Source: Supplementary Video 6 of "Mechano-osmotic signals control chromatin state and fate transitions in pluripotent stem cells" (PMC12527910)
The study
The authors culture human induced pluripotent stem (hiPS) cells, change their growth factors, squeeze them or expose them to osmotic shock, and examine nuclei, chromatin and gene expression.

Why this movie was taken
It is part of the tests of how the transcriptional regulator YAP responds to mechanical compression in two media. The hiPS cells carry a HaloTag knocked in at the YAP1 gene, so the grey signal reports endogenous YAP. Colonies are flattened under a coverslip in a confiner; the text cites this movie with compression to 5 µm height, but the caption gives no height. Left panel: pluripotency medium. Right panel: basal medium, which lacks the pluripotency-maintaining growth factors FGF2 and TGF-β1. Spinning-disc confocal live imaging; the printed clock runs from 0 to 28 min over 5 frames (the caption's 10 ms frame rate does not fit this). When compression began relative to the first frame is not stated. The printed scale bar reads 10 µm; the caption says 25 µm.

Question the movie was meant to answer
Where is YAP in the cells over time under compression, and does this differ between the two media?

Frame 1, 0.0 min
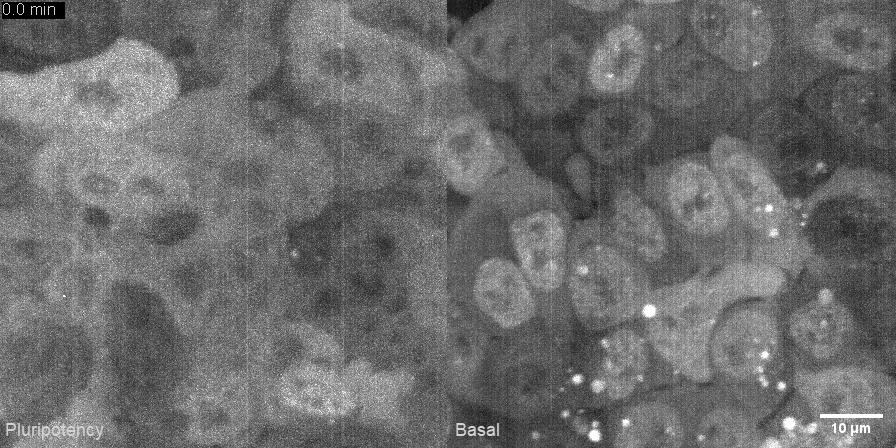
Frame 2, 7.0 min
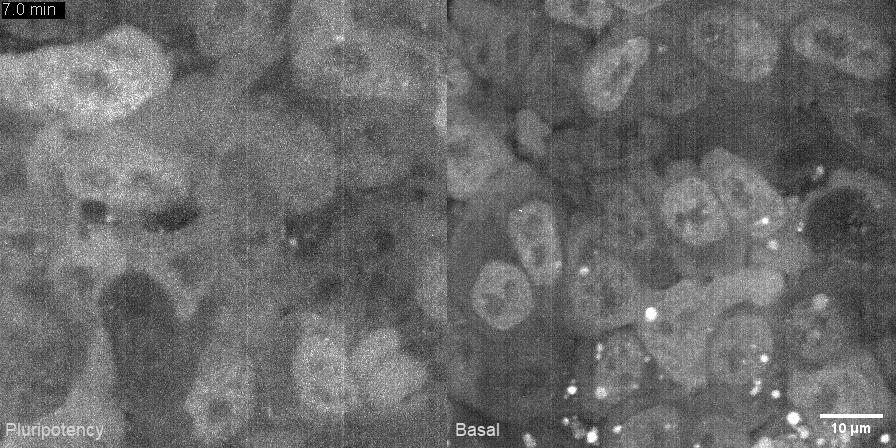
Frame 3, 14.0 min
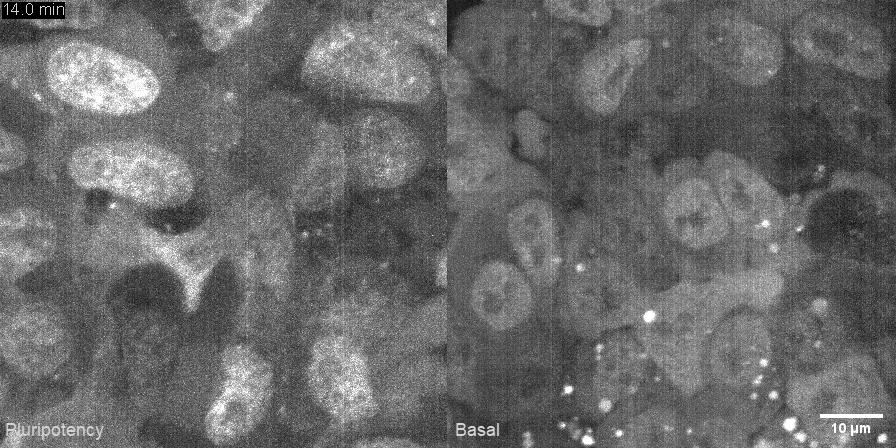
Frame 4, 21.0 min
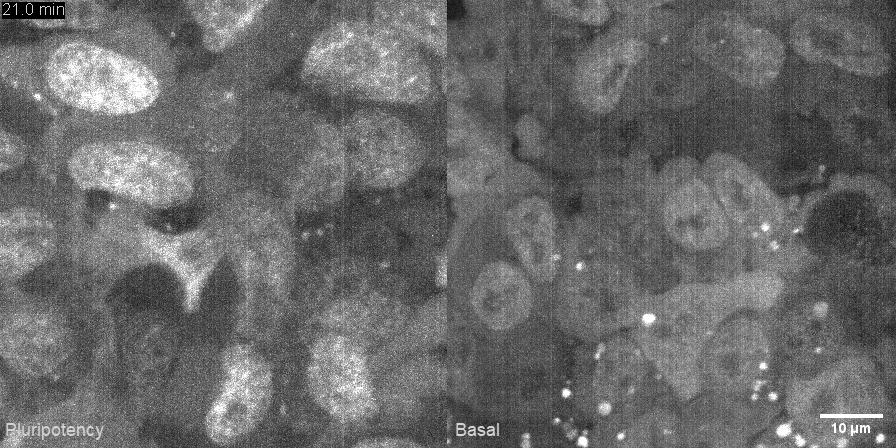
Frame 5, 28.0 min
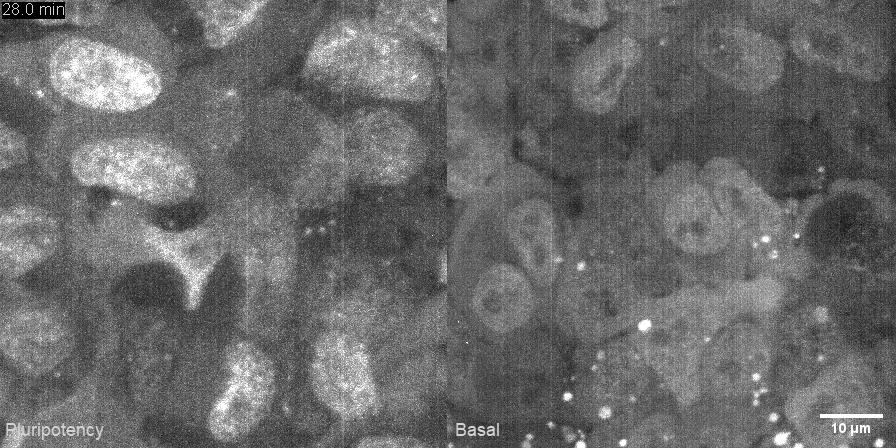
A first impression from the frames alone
YAP enters many pluripotent nuclei in one step, as the tissue stops rearranging. Seen: up to 7 min the brightest cell is almost evenly filled and cells shift. By 14 min several nuclei are sharply YAP-rich, their surroundings are dimmer and outlines hardly move again. No further gain is obvious at 21 or 28 min. Inference: a single event between 7 and 14 min, perhaps the effective contact of the confiner, moved the import-export balance quickly to a new plateau. A gradual growth-factor or transcriptional response would be less step-like. The arrival in focus of a flattened cell layer could exaggerate the step.

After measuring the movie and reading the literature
Squeezed stem cells: YAP jumps into nuclei
In one squeezed colony of human stem cells, the regulator YAP became concentrated in 10 of 13 nuclei measured, mostly within a single seven-minute gap, a fast rise that the paper's own graph already shows.

YAP acts in the nucleus. The first reader saw it enter many pluripotent nuclei in one step between 7 and 14 min, as tissue motion stopped. The decisive tests for the cause, z-stacks with a plate-height log and a mock-confined control, cannot be run on this file. What follows is one plane of one colony.

The observation holds. Measuring 13 pluripotency nuclei by one method, 10 rise clearly between 7 and 14 min, and that interval holds 69-93% of each nucleus's whole rise. Three rise only weakly. In the basal panel, 0 of 10 usable nuclei jump and 9 end lower. Moving hand-placed regions by 6 px does not close the gap in the four cells tested. "One step" is slightly too strong: five nuclei had begun to rise by 7 min.

Movement falls too: 4-5 px of local displacement between early frames, then none detectable. Frames 3 and 4 differ by little more than noise, but frame 5 is a little further away, so the colony is nearly still rather than proven frozen.

Is the jump optical? Panel total is flat and display scaling steady, so brightness is not the cause. Four nuclei showed nucleoli before the step, so the plane already cut them while YAP was even. Yet fine contrast rises sharply at the step, and nucleolar contrast is lost in two of those cells. Some plane change or flattening therefore happened, and I give a mainly optical explanation about 20%.

The cause is only partly supported. Late confiner contact is plausible, but in the paper's 3-micrometre experiment YAP is still cytoplasmic at 15 min of stated compression, so a delayed threshold fits as well. The basal panel shifts greatly one interval earlier without gaining YAP, so settling alone is not enough. Cell damage or a wrong clock could explain the stillness.

The paper already reports the core result and cites this movie. Its Fig. 2l rises from about 0.8 to 1.5 between 5 and 15 min, then 1.6 at 30 and 1.9 at 45 min: the same quick rise, though not a strict plateau. Fast YAP shifts in stem cells and YAP entry on nuclear flattening were known. What is left is a hint that entry is shared between neighbours and coincides with pinning, worth a dense z-stack series with a height log and viability marker.

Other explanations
1. Refocus or a new cell layer, little real import: about 20%. For: sharper texture at the step, nucleolar contrast lost in B and C, D's texture not carried over, field shift of 4-10 px. Against: four nuclei already in plane with N/C about 1.0-1.5; published averages of 127 cells rise over the same interval. The z-stack test cannot be run.
2. Delayed threshold after earlier contact (a form of the best explanation): about 25%. For: ED Fig. 2h lag beyond 15 min; early small rises. Against: coincidence with the end of motion.
3. Damage or arrest of the colony, or frames 3-5 closer in time than labelled, as the reason for the plateau: about 15%. For: almost no change between frames 3 and 4, while the uncompressed Video 3 colony visibly changes over 28 min (by eye) and a compressed CBX2 nucleus decorrelates (0.21-0.47 per 5 min); the caption's frame rate is impossible. Against: the paper reports damped nuclear fluctuations in this condition; texture does drop slightly by frame 5. No viability marker, so untested.
4. Display rescaling: under 3%.
Items 2 and 3 overlap with the best explanation; the numbers do not sum to 100%.

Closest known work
Nearest, opened: PMC12527910 (source). Same cells, compression and fast N/C rise, plotted in Fig. 2l. Left as new: only shared timing within one field and its coincidence with the end of motion, both from one movie.
PMC7486942 (opened, passages): endogenous YAP in epithelial and human ES cells; nuclear accumulation about 1 min after wounding; resets over 0.5-2 h. Same: fast YAP shifts. Differs: no confiner, oscillating response.
PMC6726894 (opened, passages): an agarose pad flattening nuclei raises YAP N/C in blebbistatin-treated HeLa. Same: flattening drives YAP in. Differs: no minute-scale live time course in the passages read.
PMC11423809 (opened, passages): transport in monolayers responds to force while YAP follows density. Differs: no compression time course seen.
PMC8897400 (abstract only, not opened): mechanosensitive YAP import by Importin-7.

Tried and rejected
Copied frames: rejected, frame-to-frame noise correlation 0.10-0.13. Display rescaling and panel brightening: rejected. A basal jump of opposite sign at its own settling: rejected, 0 of 10 usable nuclei gain and losses are gradual or small, largest 0.24 in b11, which leaves the plane. A strictly frozen nucleus: weakened, since 3-5 correlations fall below the ceiling. CBX2 as a frozen-cell control: only suggestive, different protein and denoised. Puncta tracking: too noisy in the pluripotency panel. Mass balance for cell A: threshold masks change area, so not comparable.

